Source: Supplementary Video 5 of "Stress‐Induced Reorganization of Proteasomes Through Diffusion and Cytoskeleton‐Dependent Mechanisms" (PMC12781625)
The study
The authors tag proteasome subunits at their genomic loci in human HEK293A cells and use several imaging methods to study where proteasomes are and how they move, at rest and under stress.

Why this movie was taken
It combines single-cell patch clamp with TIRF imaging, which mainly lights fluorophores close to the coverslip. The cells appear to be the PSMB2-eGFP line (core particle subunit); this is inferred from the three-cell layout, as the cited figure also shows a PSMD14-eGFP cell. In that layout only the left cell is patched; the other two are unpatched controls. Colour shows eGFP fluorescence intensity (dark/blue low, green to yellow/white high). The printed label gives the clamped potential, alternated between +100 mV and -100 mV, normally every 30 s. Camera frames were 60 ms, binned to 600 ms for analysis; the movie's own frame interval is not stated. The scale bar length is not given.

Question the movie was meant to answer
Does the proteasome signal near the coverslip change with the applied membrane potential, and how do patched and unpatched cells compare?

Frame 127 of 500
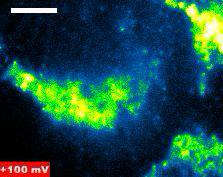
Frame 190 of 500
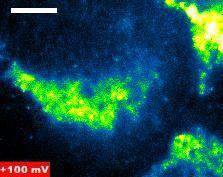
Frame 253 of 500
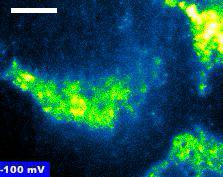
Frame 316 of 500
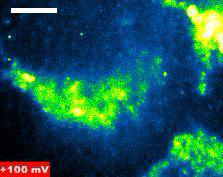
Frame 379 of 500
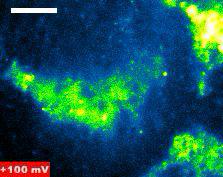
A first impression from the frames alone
Basal PSMB2 signal follows clamp voltage slowly, with a lag after each switch and incomplete return. Earlier measurements in the notes give a loss of about 8% in each +100 mV period. Each loss stops after return to -100 mV, recovery is only partial, and neither neighbour follows. The turns lag the steps, and the second recovery starts later (about 40 frames) than the first (about 10-20 frames). Membrane charging is far faster than this, so a direct electrical pull is unlikely. A slow intermediary is inferred: ion entry or pH, lipid or anchor turnover, cell volume, or membrane height. The longer second lag could mean the cell retains some memory of earlier steps, but that rests on one cell and two cycles.

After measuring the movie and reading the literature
Proteasome signal ramps slowly with voltage; memory unproven
When one cell's membrane voltage is switched, proteasome light near the glass ramps down or up through most of each step, as the paper already plots; the claimed growing delay and incomplete return depend on the region measured and on voltage labels whose timing disagrees with the paper's own figure.

What could settle this claim cannot be run here: raw counts, hardware-timed steps, a membrane dye in the same field, and several cells at each step length. Latency and mechanism therefore stay open.

What is seen: in the one clamped cell, dense basal proteasome signal falls 8.7% and 7.3% in the two +100 mV periods, and neither of two neighbours follows. No drift or frame repetition explains it. The signal ramps through the step rather than jumping. Ramps appear in 4 of 6 proteasome-tagged clamped panels in Videos 5, 6 and 8. A straight line is not beaten in 16 of 18 segments from three cells; two prefer an exponential.

The lag is weak. The core turns at 102, 218, 306 and 400 against labels at 101, 201, 301 and 401; only one turn is late by more than 10 frames. The labels are also uncertain: for this cell Fig 3C puts the steps at about 84, 137, 192 and 245 s, the movie at 60, 120, 180 and 240 s. In Video 6 the cycle is 104 frames against a printed 100, so delay grows against the labels. That may be label drift or true slowing. Video 8 does not support one common clock error: its two responding panels give 99 and 108.

The late second recovery is present in the core (rise from 433) but not the wider outline (397). Return is 54% and 38% in the core, 126% and 71% in the wider outline. The Methods apply an exponential bleach correction, and the empty background climbs, so a deficit cannot be assigned to biology; subtracting that background makes the core deficit larger, not smaller.

Cause is untested. Membrane charging is much faster than the ramp, so a slow intermediary is a fair inference. The paper's drug results, seen in Fig 3E, point to the cytoskeleton. A depolarization-to-lipid-to-Rac1 route acts over minutes elsewhere. A general optical or height effect may contribute: one eGFP-USP21 cell swings 1.55% in phase, although the plotted USP21 trace in Fig 3D does not turn at each step. Integration of voltage is not favoured, since 60 s steps gave no larger change than 30 s steps in other cells.

The paper already plots the slow response and its neighbour controls. Delay, deficit and memory are not discussed there, and one cell with two cycles does not establish them.

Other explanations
1. Membrane height, volume or eGFP brightness (for example pH). As a minor part about 40%, as main cause about 25%. For: in V7, eGFP-USP21 swings 1.55% in phase with V6 (peak 51 vs 49 of about 104), best period 105 (101.5-109.5); loss in the core is fairly even, about 5-8% over most of its length. Against: 1 cell, visible mainly in the first half of the movie; the paper's plotted USP21 trace in Fig 3D wanders by about 0.01 and does not turn at each step; the paper finds low rates in USP21 (S8E). Untested: membrane dye.
2. Step-to-step memory. About 10%. For: core plateau 397-433; V6 delay against labels grows 2.2 +/- 0.4 frames per step, which label drift and true slowing would both give. Against: wide outline shows no plateau; one event in one cell; no growth in either V8 panel with all turns.
3. Bleaching and its exponential correction produce the incomplete return. About 65% for that feature only. For: region changes recovery from 54% to 126%, and background climbs. Against: core minus background recovers less, not more. Untested: raw counts.
4. A real fixed latency of several seconds. About 30%. For: V8 bottom right turns 8-24 frames after labels in its first seven turns, first trough here 17 frames late. Against: V6 first turns 0-6 frames, three of four turns here within 5 frames; label timing uncertain.
5. Focus drift or lamp change. Under 5% (neighbours do not follow, drift 0.2 px or less).
6. Direct electrical pull on proteasomes. Under 5%, by time scale only; not tested.

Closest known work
PMC12781625 (opened; the source): same cell, same slow voltage-following response and neighbour controls in Fig 3C. Left over: only timing details (one late turn, one core plateau, region-dependent return), none established here.
PMC6973152 (opened in passages): Nav1.5-dependent depolarization over minutes raises Rac1 colocalization with phosphatidylserine and Rac1 activation; it cites voltage-driven lipid redistribution and K-Ras clustering. Same: slow voltage-to-cytoskeleton route. Differs: no proteasomes, no clamp cycles.
PMC9276530 (abstract only): actin remodelling and proteasome homeostasis in yeast; no voltage.
Searches found no other paper on clamp-driven proteasome movement.

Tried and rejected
Tried: repeated frames, drift, sharpness, area, map of the swing, bootstrap turning points, plateau fits, exponential against linear ramps, best-period scan, regression of delay on step number. Withdrawn: the statement that V6 and V8 share a 52-frame step, since V8 bottom left fits 99 and bottom right 108 per cycle; and that freeing step length rules out growing delay, since the fit absorbs it. Rejected: fixed-threshold area as evidence for adhesion change, since it follows intensity. Not usable: off-period maximum in the main movie (too few cycles), turns fitted in V8 top panels and V7. Colour-table inversion is approximate, so percentages may shift; luminance gave the same turns within 2 frames.

